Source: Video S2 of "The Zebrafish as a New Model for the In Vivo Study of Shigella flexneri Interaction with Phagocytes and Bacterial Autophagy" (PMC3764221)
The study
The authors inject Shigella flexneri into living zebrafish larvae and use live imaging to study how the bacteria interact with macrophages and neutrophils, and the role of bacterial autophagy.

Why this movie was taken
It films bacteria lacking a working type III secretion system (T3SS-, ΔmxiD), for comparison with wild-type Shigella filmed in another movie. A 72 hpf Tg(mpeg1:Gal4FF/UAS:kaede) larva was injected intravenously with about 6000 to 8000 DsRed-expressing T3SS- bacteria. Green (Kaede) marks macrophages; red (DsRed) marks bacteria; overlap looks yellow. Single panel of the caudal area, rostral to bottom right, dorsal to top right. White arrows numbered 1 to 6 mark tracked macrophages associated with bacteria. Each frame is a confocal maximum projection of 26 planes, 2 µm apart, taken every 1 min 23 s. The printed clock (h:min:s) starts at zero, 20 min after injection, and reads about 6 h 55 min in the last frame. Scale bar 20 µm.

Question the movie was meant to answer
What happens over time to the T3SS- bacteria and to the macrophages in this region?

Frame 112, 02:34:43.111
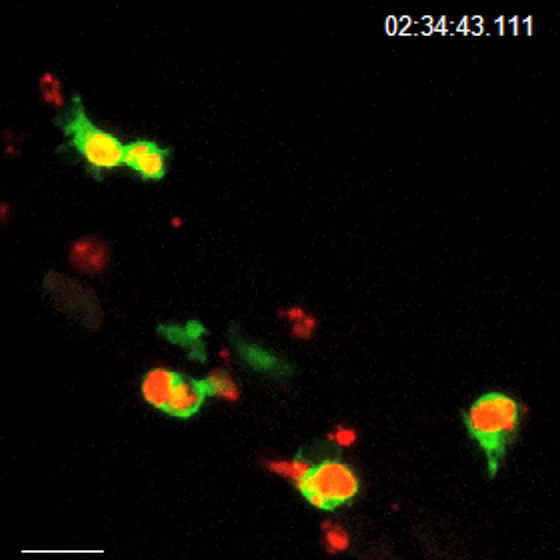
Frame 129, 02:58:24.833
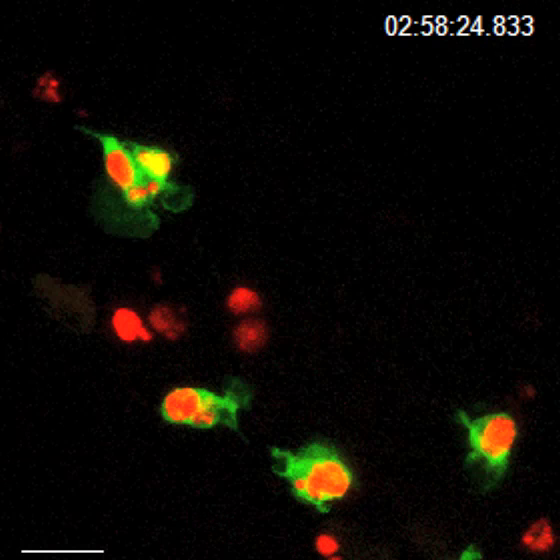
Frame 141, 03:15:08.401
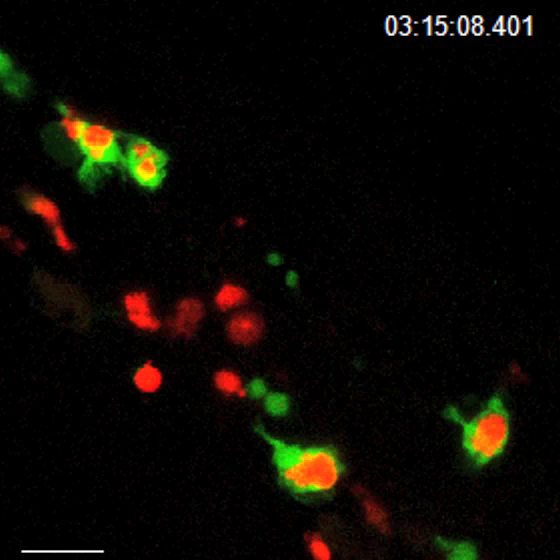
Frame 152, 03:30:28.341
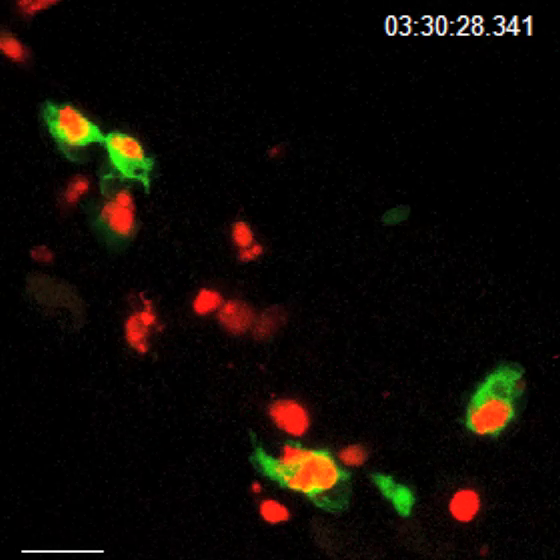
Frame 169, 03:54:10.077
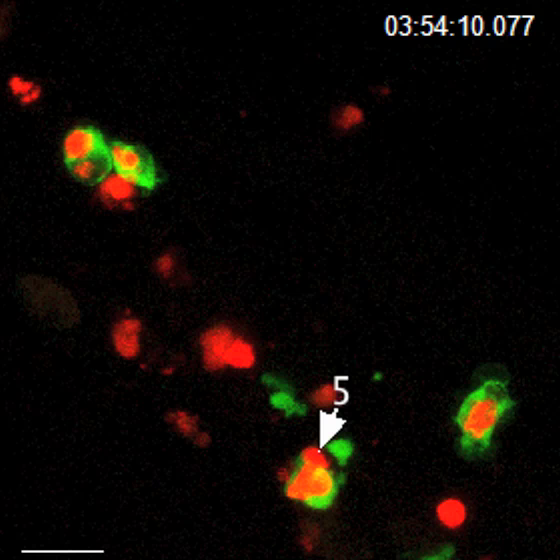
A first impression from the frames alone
A second wave of bright DsRed bodies appears after free bacteria are nearly gone. Seen: free bacteria are scarce by about 2:01. Kaede-negative DsRed bodies are few and often dim or granular until about 2:35, then become more numerous and many appear brighter and smoother from about 2:57 to past 5:00. Inference: local uptake from blood is a poor explanation for this late rise. Arrival of cells loaded elsewhere, transfer from dying macrophages, DsRed release inside hosts, or bacterial growth in a Kaede-negative cell could each explain it. Growth would matter because the notes infer containment from absence of visible outgrowth.

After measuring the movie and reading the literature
Late red bodies mostly arrive already loaded
In one fish larva, hours after weakened Shigella had nearly vanished from the blood, red bodies without the macrophage label became more numerous in the tail vessels, and most bright ones that could be followed appeared whole at an empty spot, though bacterial growth was not directly tested.

What cannot be tested here comes first. The movie has no neutrophil, death or bacterial viability marker, and bright bodies are clipped. So who carries the late red cargo, whether macrophages die, and whether any bacteria divide remain inference. All counts are from one larva.

The late rise is real. After free T3SS- Shigella have nearly gone, red outside Kaede cells climbs from 1.2M at frame 111 to 3.3M at frame 171, then declines. Kaede-negative bodies go from about 8 to 16 per frame and bright ones from 0.2 to about 4.5. A pigmented patch stays steady, so the display did not brighten.

Most bright bodies look delivered. Of 16 that were first seen in frames 112-180 and could be followed, 10 appeared where the previous frame was dark, 3 where red was already present or adjacent, and 3 beside Kaede signal. Some arrive with streaks (frames 120-121 and 125). In frames 112-150 the gain is appearances over disappearances, while matched bodies show no net gain. This counts arrivals in a projection; it does not show their route.

Measurements against this: 11 of 33 well-followed bodies gained more than 25%, 15 were flat and 7 fell; among the 17 least saturated, 5 gained and the median was unchanged. Matched bodies also gained in frames 200-230. Merging, release of DsRed, focus or growth could each contribute. Two settled bodies became brighter and smoother. Fig S1E does not settle growth: T3SS- counts fall as a group, but about three medium/high-dose larvae at 24 h lie above the inoculum. I put growth as a material cause at about 7%.

Some cargo is local. Two of six tracked macrophages, 4 and 5, break up in view at 133-136 and 170-171, with red Kaede-negative material at or near the place. Cell 3 detaches and leaves whole. Kaede-associated red falls about 1.0M while outside red rises about 2.0M, so transfer is a part of unknown size.

The paper does not discuss these bodies. Fig S3A ends at 2:22 with 'without any sign of cell death', and the movie legend says T3SS- bacteria do not cause macrophage death; the later frames sit awkwardly with both, but break-up is not proof of death. Wild-type Video S3 shows no late rise, with another strain and fluorophore.

The nearest opened paper, PMC5105072, already reports red foci accumulating as E. coli clears from blood, and overloaded macrophages dying and being engulfed. What is left is a new case with T3SS- Shigella and the timing and abruptness of the arrivals.

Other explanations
Transfer from breaking macrophages as the main source (about 20%; real as a part): Kaede-associated red fell about 1.0M over frames 111-171 while outside red rose about 2.0M. Much of the rise precedes loss of cell 5. Dispersal of saturated cargo would raise apparent red, so shares are not fixed; 3 of 16 bright bodies began beside Kaede signal.
DsRed release, maturation, compaction or depth change inside hosts (contributory): two settled bodies brightened over frames 121-149, one 38k to 57k unsaturated, one 84k to 102k while saturation rose 0 to 47%, and looked smoother. Does not make new bodies.
Bacterial growth in a Kaede-negative cell (about 7% as a material cause): against, 10 of 16 abrupt starts, median track ratio about 1, no visible enlarging rod clusters. For, the 11 of 33 gaining tracks, saturation that hides growth, and Fig S1E, where about 3 medium/high-dose T3SS- larvae at 24 h lie near 10^5.5-10^6 CFU, above inoculum, although the group falls significantly. So the text's 'always decreased' does not exclude growth in an individual larva.
Late uptake from local blood (under 5%): free bacteria nearly absent.
Gain drift or photoconverted Kaede (about 2%): checks.
Saturation only: cannot explain the near doubling of body number.

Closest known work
Nearest, PMC5105072 (opened by passages): intravenous DsRed E. coli in zebrafish; circulating bacteria vanish as large red foci in the caudal haematopoietic tissue rise to about 16 at 1 day, then fall; overloaded macrophages lose GFP, die and are engulfed by nearby macrophages; neutrophils also engulf. Left as new: the same pattern with T3SS- Shigella, and that 10 of 16 bright Kaede-negative bodies turn up abruptly at about 2.5-4.2 h. One larva.
PMC3764221 (source): neutrophil scavenging of dead macrophages, wild type.
PMC5894947 (opened): review, ties macrophage death to the T3SS.
PMC12830592 (opened): Salmonella SPI-1/2 mutant preserves macrophages and neutrophils, contrary to break-up here.
PMC6020294 (opened): T3SS- Shigella weakly raises neutrophil number, later time scale.
The title search for the zebrafish phagocyte-strategy paper, a lead recalled from memory, did not return it.

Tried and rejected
Gain drift (pigment control flat) and Kaede conversion (red/green flat, but selected objects). In-place growth as the main driver in 112-150, though not excluded in single bodies: 11 of 33 gained over 25%. Total red as a conservation test: not decisive, because saturated cargo becomes unsaturated when dispersed. Whole-movie body tracking: fragmented (694 tracks, 76 of at least 8 frames). Video S3 as a strict control: rejected, strain and fluorophore differ. CFU data as proof of no growth: withdrawn after opening Fig S1E.

